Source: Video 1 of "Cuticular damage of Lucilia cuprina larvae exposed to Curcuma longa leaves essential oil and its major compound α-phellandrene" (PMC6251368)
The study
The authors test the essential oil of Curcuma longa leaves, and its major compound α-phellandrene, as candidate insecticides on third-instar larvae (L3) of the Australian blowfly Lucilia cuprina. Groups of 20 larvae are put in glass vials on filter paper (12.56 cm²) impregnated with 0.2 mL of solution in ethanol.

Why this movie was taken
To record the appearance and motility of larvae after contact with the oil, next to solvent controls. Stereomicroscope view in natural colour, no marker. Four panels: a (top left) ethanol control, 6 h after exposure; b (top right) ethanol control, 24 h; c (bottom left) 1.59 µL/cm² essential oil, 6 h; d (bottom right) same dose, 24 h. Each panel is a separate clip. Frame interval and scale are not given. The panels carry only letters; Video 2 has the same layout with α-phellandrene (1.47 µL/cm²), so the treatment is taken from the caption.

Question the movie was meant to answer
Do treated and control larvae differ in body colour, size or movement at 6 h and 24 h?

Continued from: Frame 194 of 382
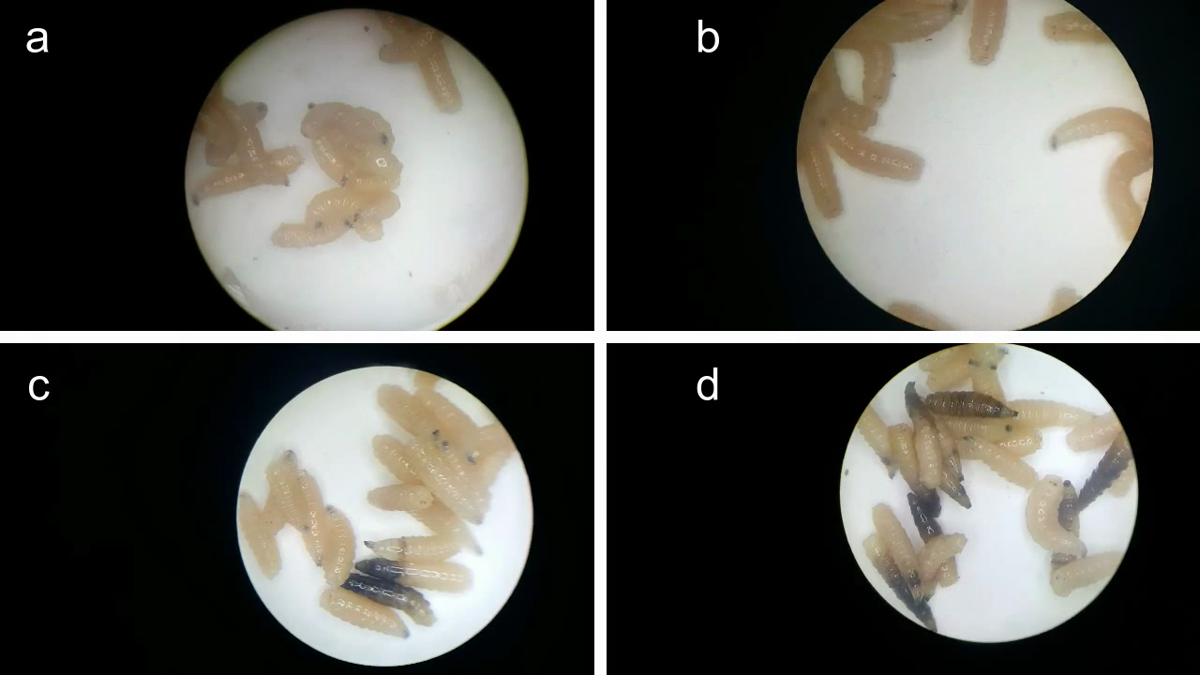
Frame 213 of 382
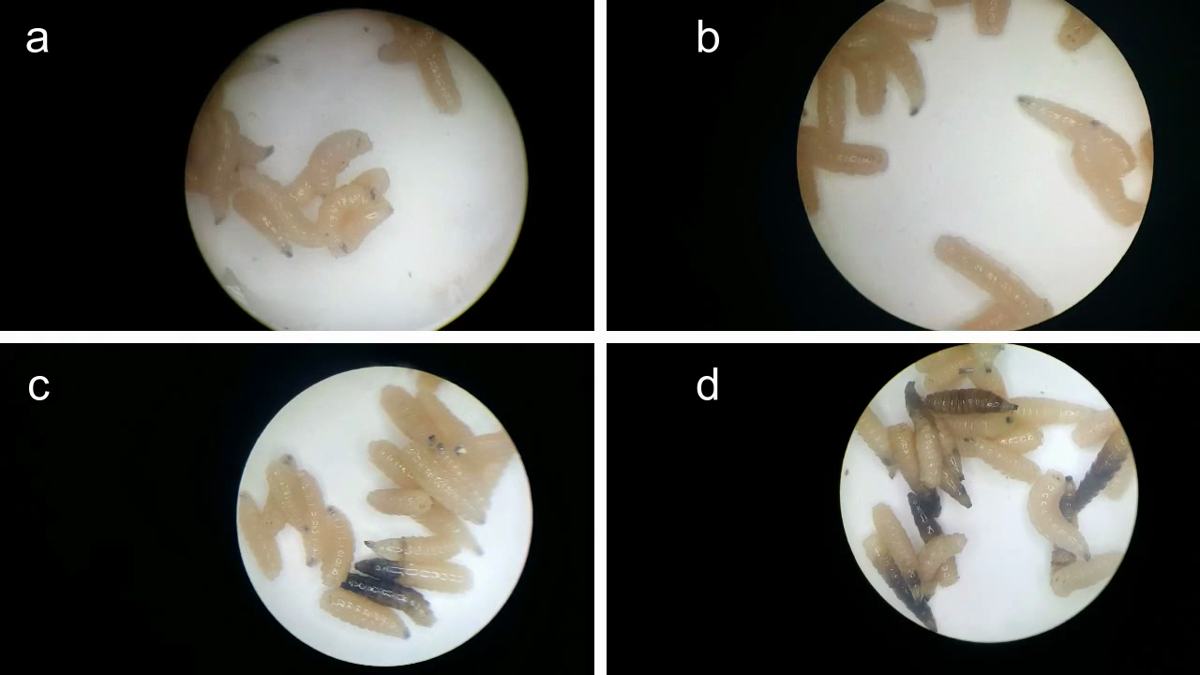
A pale larva treated for 24 h can release a strong bend as well as form one. The larva curled across its darkened neighbour opens from a C, swinging its dark-tipped head end outward until only a shallow curve remains. Reversal argues against fixed muscle contracture: one side probably relaxes while internal pressure, and perhaps opposing muscles, straighten the tube. The larva still does not travel, so bending without a crawling cycle remains the defect. At 6 h, small shifts among treated pale bodies are inconclusive; blackened larvae show no clear bending.

The 24 h controls couple bending to reaching. Two larvae cross again as one uncurls and pushes its head over the other, while a cluster member thrusts out a thin head and then hooks it down. Another larva comes into view blunt tail first, by backing up or a tail swing, though a neighbour may have pushed it. At 6 h, a coiled control opens out toward the edge group, and the cluster loosens.

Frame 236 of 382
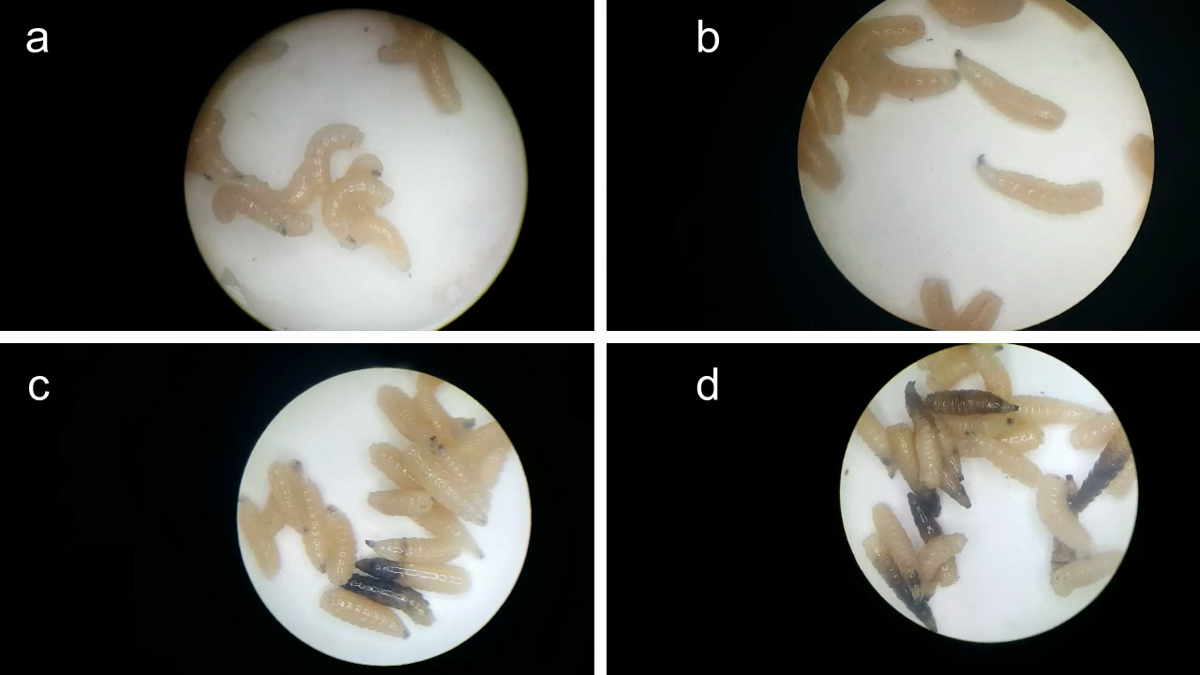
The 24 h controls turn a tangled contact into separate crawling. The crossed larvae slide apart, and each reaches forward with a thin head and then draws its blunt tail up behind. One heads for the cluster, where a member stretches out until their heads meet. The other first extends along its neighbour's flank, then swings its head away and crawls off alone, so contact does not dictate direction. The larva that appeared tail first now draws its tail back toward the edge, fitting headfirst departure.

At 6 h, a coiled control thrusts out its dark-tipped head, then shortens and bends, while another arches into an S.

In the 6 h treated group, the pale edge larva swings its dark tip across its neighbour and again raises it clear of the bodies. It has now lifted its front end three times, so this is repeated head-sweeping and not an isolated twitch. At 24 h, the formerly bending larva draws its head end back slightly, probably by renewed muscle shortening, and a pale larva at the edge arches its front. None of these larvae crawls; blackened larvae remain without clear active bending.

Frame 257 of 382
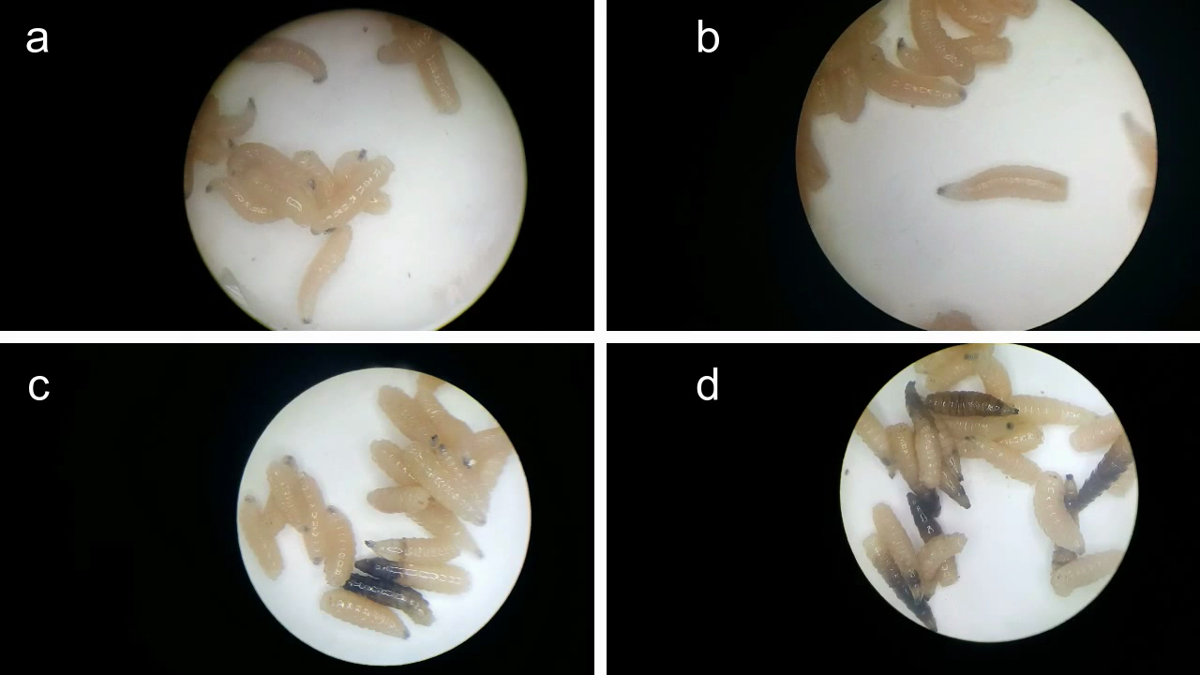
The 24 h controls cast their heads before committing to a direction, even without touching another larva. The lone crawler hooks its head to one side, sweeps it across to the other with its whole body arched, then shortens, straightens and makes slight headway. Its tail stays near the same place during the sweep, which fits alternating one-sided contraction of the front segments. In *Drosophila* larvae such head sweeps choose the next direction of crawling (PMC3156121); what this one senses is unknown. The larva heading for the cluster pushes in among its members and bends, while another enters from the edge headfirst.

At 6 h, one control stretches out of the cluster and draws most of its body clear, as another crawls in from the edge.

In the 24 h treated group, the formerly bending larva shifts and straightens its trunk in place. Its darkened neighbour's outline changes too, probably because it was pushed. At 6 h, the raised pale front end swings back onto its neighbour, and a pale larva at the opposite margin brings its own dark tip into view. None of them crawls, so head movements persist without propulsion.

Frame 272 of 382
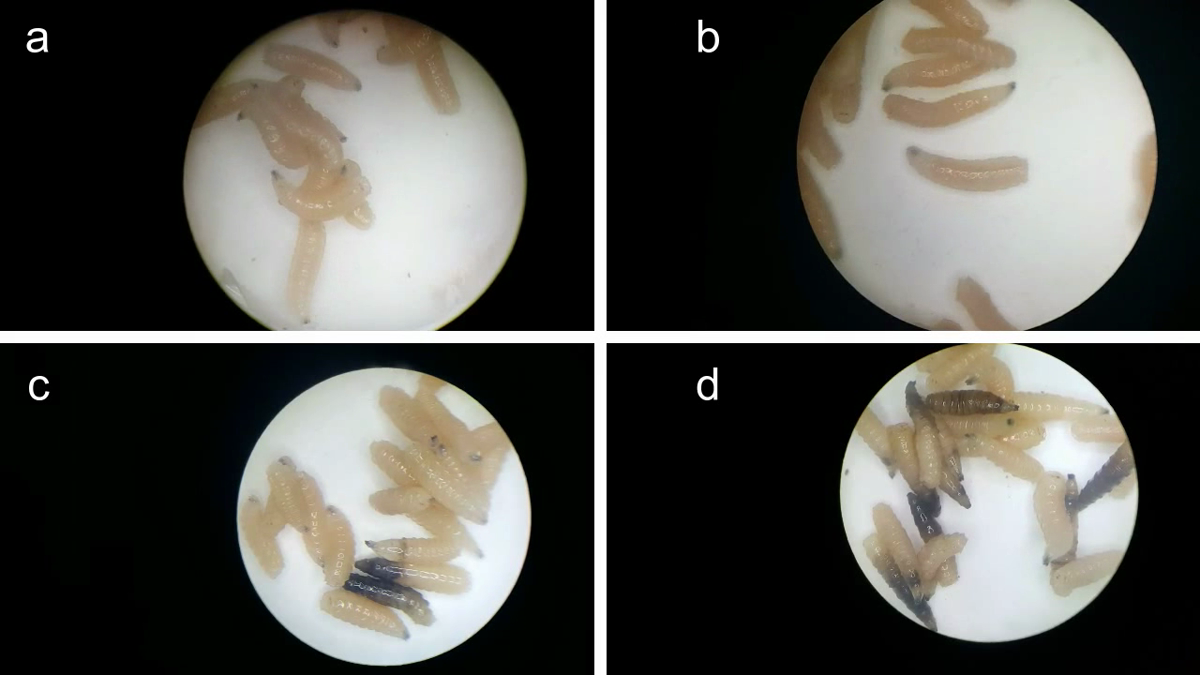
The lone 24 h control now crawls while it casts. It hooks its head to one side, straightens, hooks to the other side and begins to unbend, and meanwhile its blunt tail creeps steadily forward. Casting and propulsion can therefore overlap, which refines my earlier picture of separate modes; probably one-sided front contractions ride on weak body waves. Nearby the cluster loosens, and two members end up side by side with heads facing opposite ways, so neighbours do not share a heading. At 6 h, the edge control crawls fully into view headfirst, while the tight mound draws out as its members stretch and slide.

In the 24 h treated group, the bending larva swings its head end right across its narrow, darkened neighbour to the far side, pushing the mouthparts out as it goes. That resembles a slow version of the control's cast, with the tail left in place. A pale larva lying against the brown one thins and extends its dark-tipped front end, and an edge larva lowers its mouthparts between its neighbours. All three probably still raise pressure in the front segments. At 6 h, a pale edge larva shows a dark tip again, with little other change. No treated larva crawls, and the blackened ones show no clear movement of their own.

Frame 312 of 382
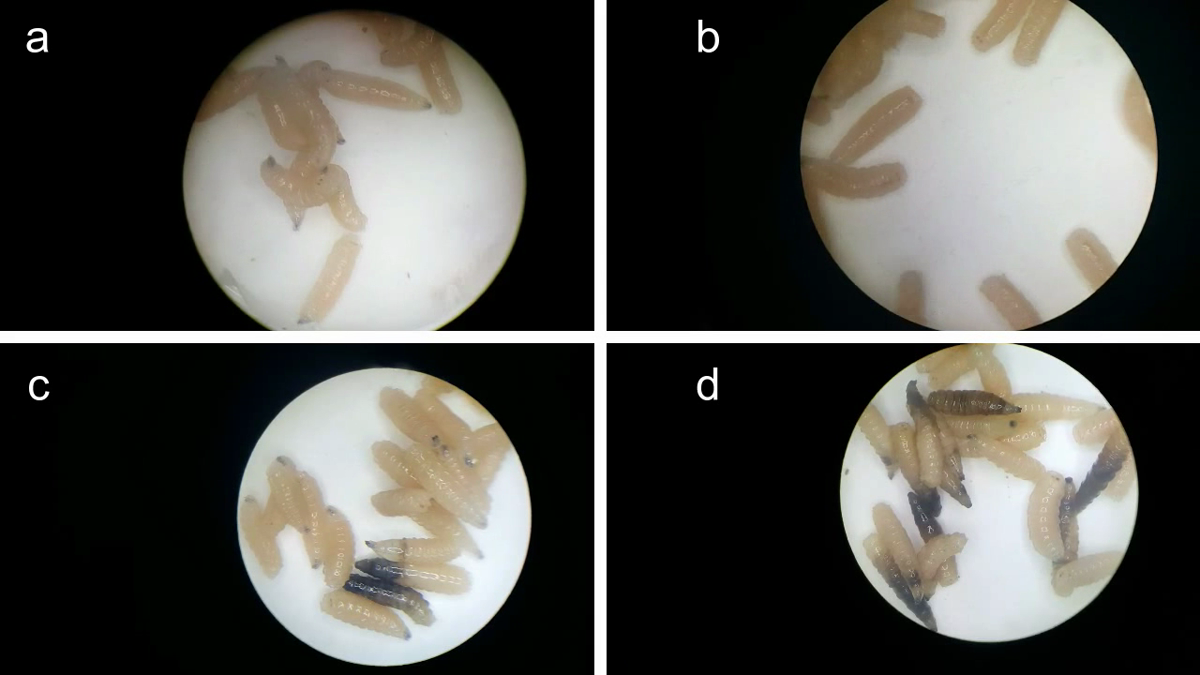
The 24 h controls have emptied the open centre, mostly by headfirst crawling. The lone crawler straightens, reaches its head to an edge larva, then shortens and bends as its tail follows. A cluster member turns and crawls after it until its head meets the first one's flank, while other members leave view. Around the margin, blunt tails mostly face inward, which suggests shared outward movement, probably wall-seeking or the light avoidance common in maggots. One larva shows its tail first, perhaps swinging along the edge.

At 6 h, one control draws clear of the cluster, and another advances headfirst to a neighbour's flank.

In the 24 h treated group, the bending larva hooks its head end to the side away from its narrow, darkened neighbour, exposing it along nearly its whole length, then straightens and begins to curve back toward it. It can therefore bend to either side, which argues against one-sided paralysis or a stuck contraction; the steering movement survives while the crawling cycle is still absent. A larger dark body beside it changes outline, but pale neighbours shift too, so pushing is possible. At 6 h, a pale body slides in and out of a gap at the edge, and the others barely change.

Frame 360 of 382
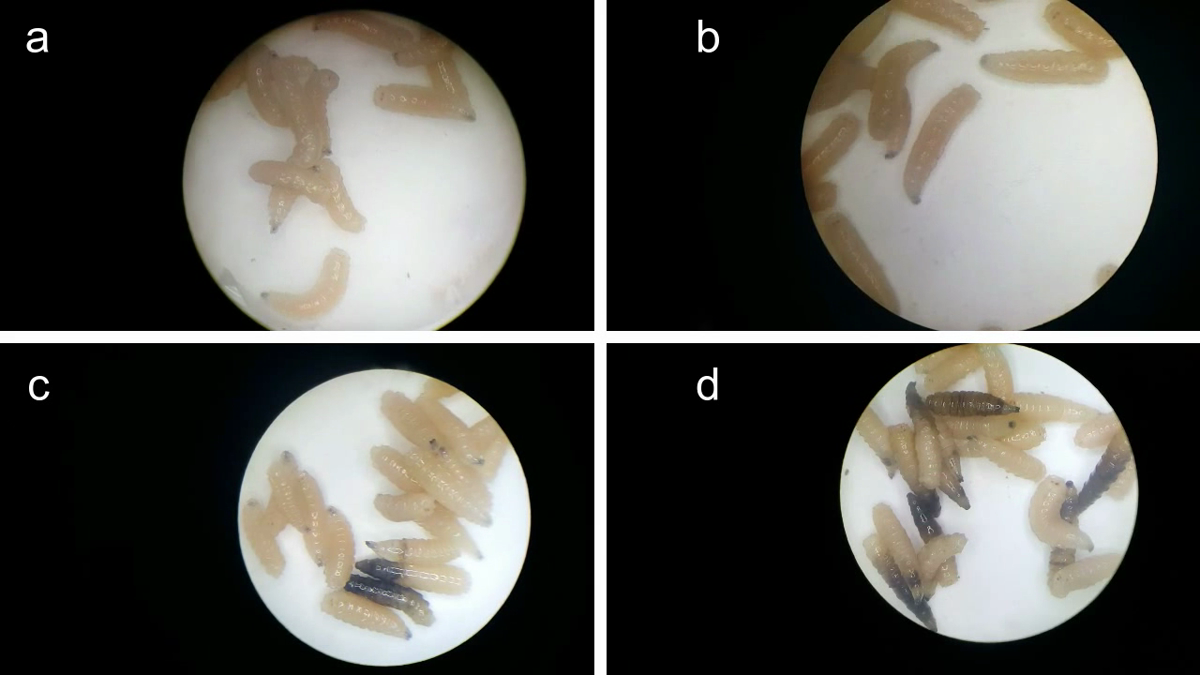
The 24 h controls re-enter the open centre while others leave, so the outward movement I described was not a lasting group direction and fits wall-seeking or light avoidance less well. Three blunt tails steadily withdraw at the margin, consistent with headfirst departure. Meanwhile one larva pushes its head out of the cluster, folds up against it, then flings its rear clear within a few frames and straightens in the open; a second head pushes out beside it. Two others crawl in headfirst along opposite edges. The quick swing is probably a tightly curled body springing open once its rear is freed, though contraction of the rear segments could add to it.

At 6 h, the control reaching out of the mound draws its tail free, and the lone larva bends its head aside into a C.

In the 24 h treated group, the repeatedly bending pale larva returns to the first side and curls into its tightest C yet, raising its mouthparts across its darkened neighbour, then begins to open. Its muscles clearly still shorten strongly, yet no crawling wave follows, again favouring faulty coordination over weakness. The edge larva at 6 h still turns its dark tip from side to side; other treated larvae barely change.

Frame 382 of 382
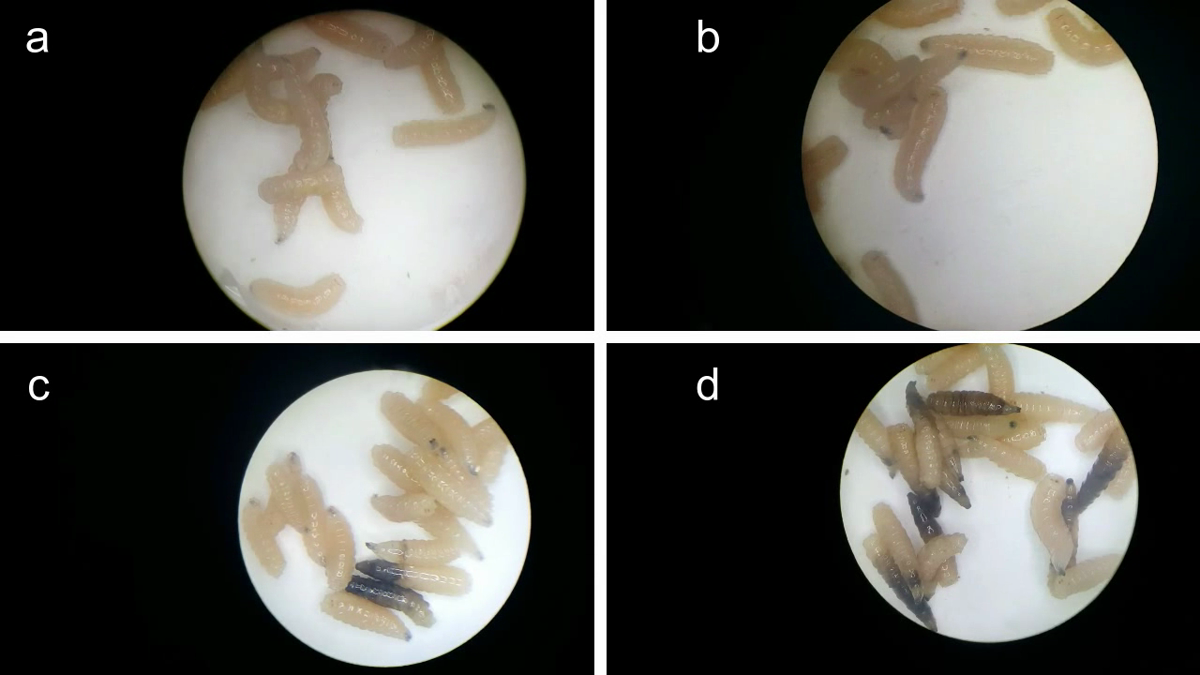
A pale larva treated for 24 h relaxes its tightest bend, so bending and release repeat without propulsion to the end. Its C opens until the body is only slightly bowed, with the head end swinging back along its narrow, darkened neighbour. Its tail is still close to where it began. Muscle shortening and relaxation both survive here, to either side, which fits poor coordination or drive, though weak hook grip could also prevent travel. Other treated larvae barely change.

The 24 h controls keep propelling and steering. One crawls headfirst into the cluster with its tail following, and another withdraws its tail at the margin. A cluster member extends its head, then curls it sharply back; the larva in the open swings its rear while its head stays nearly still. At 6 h, an edge control hooks its head, stretches it out and pulls free, while the lone larva relaxes its C into a shallower arc.

Treatment therefore differs from solvent in darkening and crawling at both times. Size cannot be judged without a scale, nor can stillness alone establish death; blackened larvae never clearly move by themselves.

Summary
Blowfly maggots move by squeezing a fluid-filled body with segmental muscles, so crawling requires muscle force and coordinated waves. Control larvae kept both throughout the 6 h and 24 h clips. At 24 h they reached, shortened and crossed by frame 78, completed headfirst crawling cycles by frame 162, and cast their heads while crawling around frames 257–272. At 6 h they left and rejoined clusters; by frame 382 the mound had been extensively rearranged. Contacts were temporary at both times.

Treated larvae moved far less, but several pale ones worked their front segments from the first frames. At 6 h, one raised its head end clear of its neighbours around frames 14, 78 and 236 and swept it back each time, and another slowly uncurled between frames 92 and 162. At 24 h, one withdrew and re-extended its mouthparts by frame 36, curled into a C by 194, bent to the opposite side around 284–298, and curled again by 349, while its tail stayed nearly in place. Blackened larvae never clearly moved by themselves; their shifts came where pale neighbours pressed on them. Darkening did not visibly spread during either clip, so it arose earlier, probably through melanisation or post-mortem change.

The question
The movie answers this partly. Movement differs clearly: over 12 frames, about 11% of the larval area changes in 6 h controls and 34% in 24 h controls, against about 1% and 2% in the treated groups (medians). Controls crawl, turn and exchange neighbours (frames 78, 162, 257, 382), whereas treated larvae show head sweeps and bends but no crawling cycle. Colour also differs clearly: controls stay pale, while at 6 h one treated larva is mostly black, one is black only toward the head and one is banded, and more are dark at 24 h (frame 1 onward). Many treated larvae remain pale. The 6 h to 24 h increase is only suggestive, because the clips are separate and the larvae visible may differ. Size is not answered: there is no scale, and living larvae change length as they move. Death cannot be established from stillness. The control clips also appear in the companion movie on α-phellandrene, so that movie does not replicate them.

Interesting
1. Treated pale larvae keep head-sweeping and bending but not crawling (6 h, frames 14, 78, 236; 24 h, frames 194–382). In *Drosophila* larvae these are two alternating motor programs, one-sided contraction of front segments and tail-to-head waves (PMC3156121), so the oil may spare the first and block the second. Weak hook grip or obstruction by neighbours could contribute. Sure of the behaviour, unsure of the cause. Test: film isolated larvae on agar, and record motor nerves and muscle force along the body.

2. Darkening often sits at the head end with paler regions behind, in one 6 h larva with a sharp border (frames 1 and 382, both treated times). Larvae treated with α-phellandrene in the companion movie show the same pattern at 6 h. Damage or phenoloxidase activity may begin where oil is swallowed or meets thin front cuticle. Sure of the pattern, unsure of the cause. Test: apply oil to defined regions, block phenoloxidase, and compare with larvae killed by cold.

3. Some darkened larvae at 24 h look narrow and shrunken beside pale neighbours. They may have lost haemolymph or water through damaged cuticle, but viewing angle or original size could explain it. Low confidence. Test: weigh and photograph individuals over time, with dye to detect leakage.

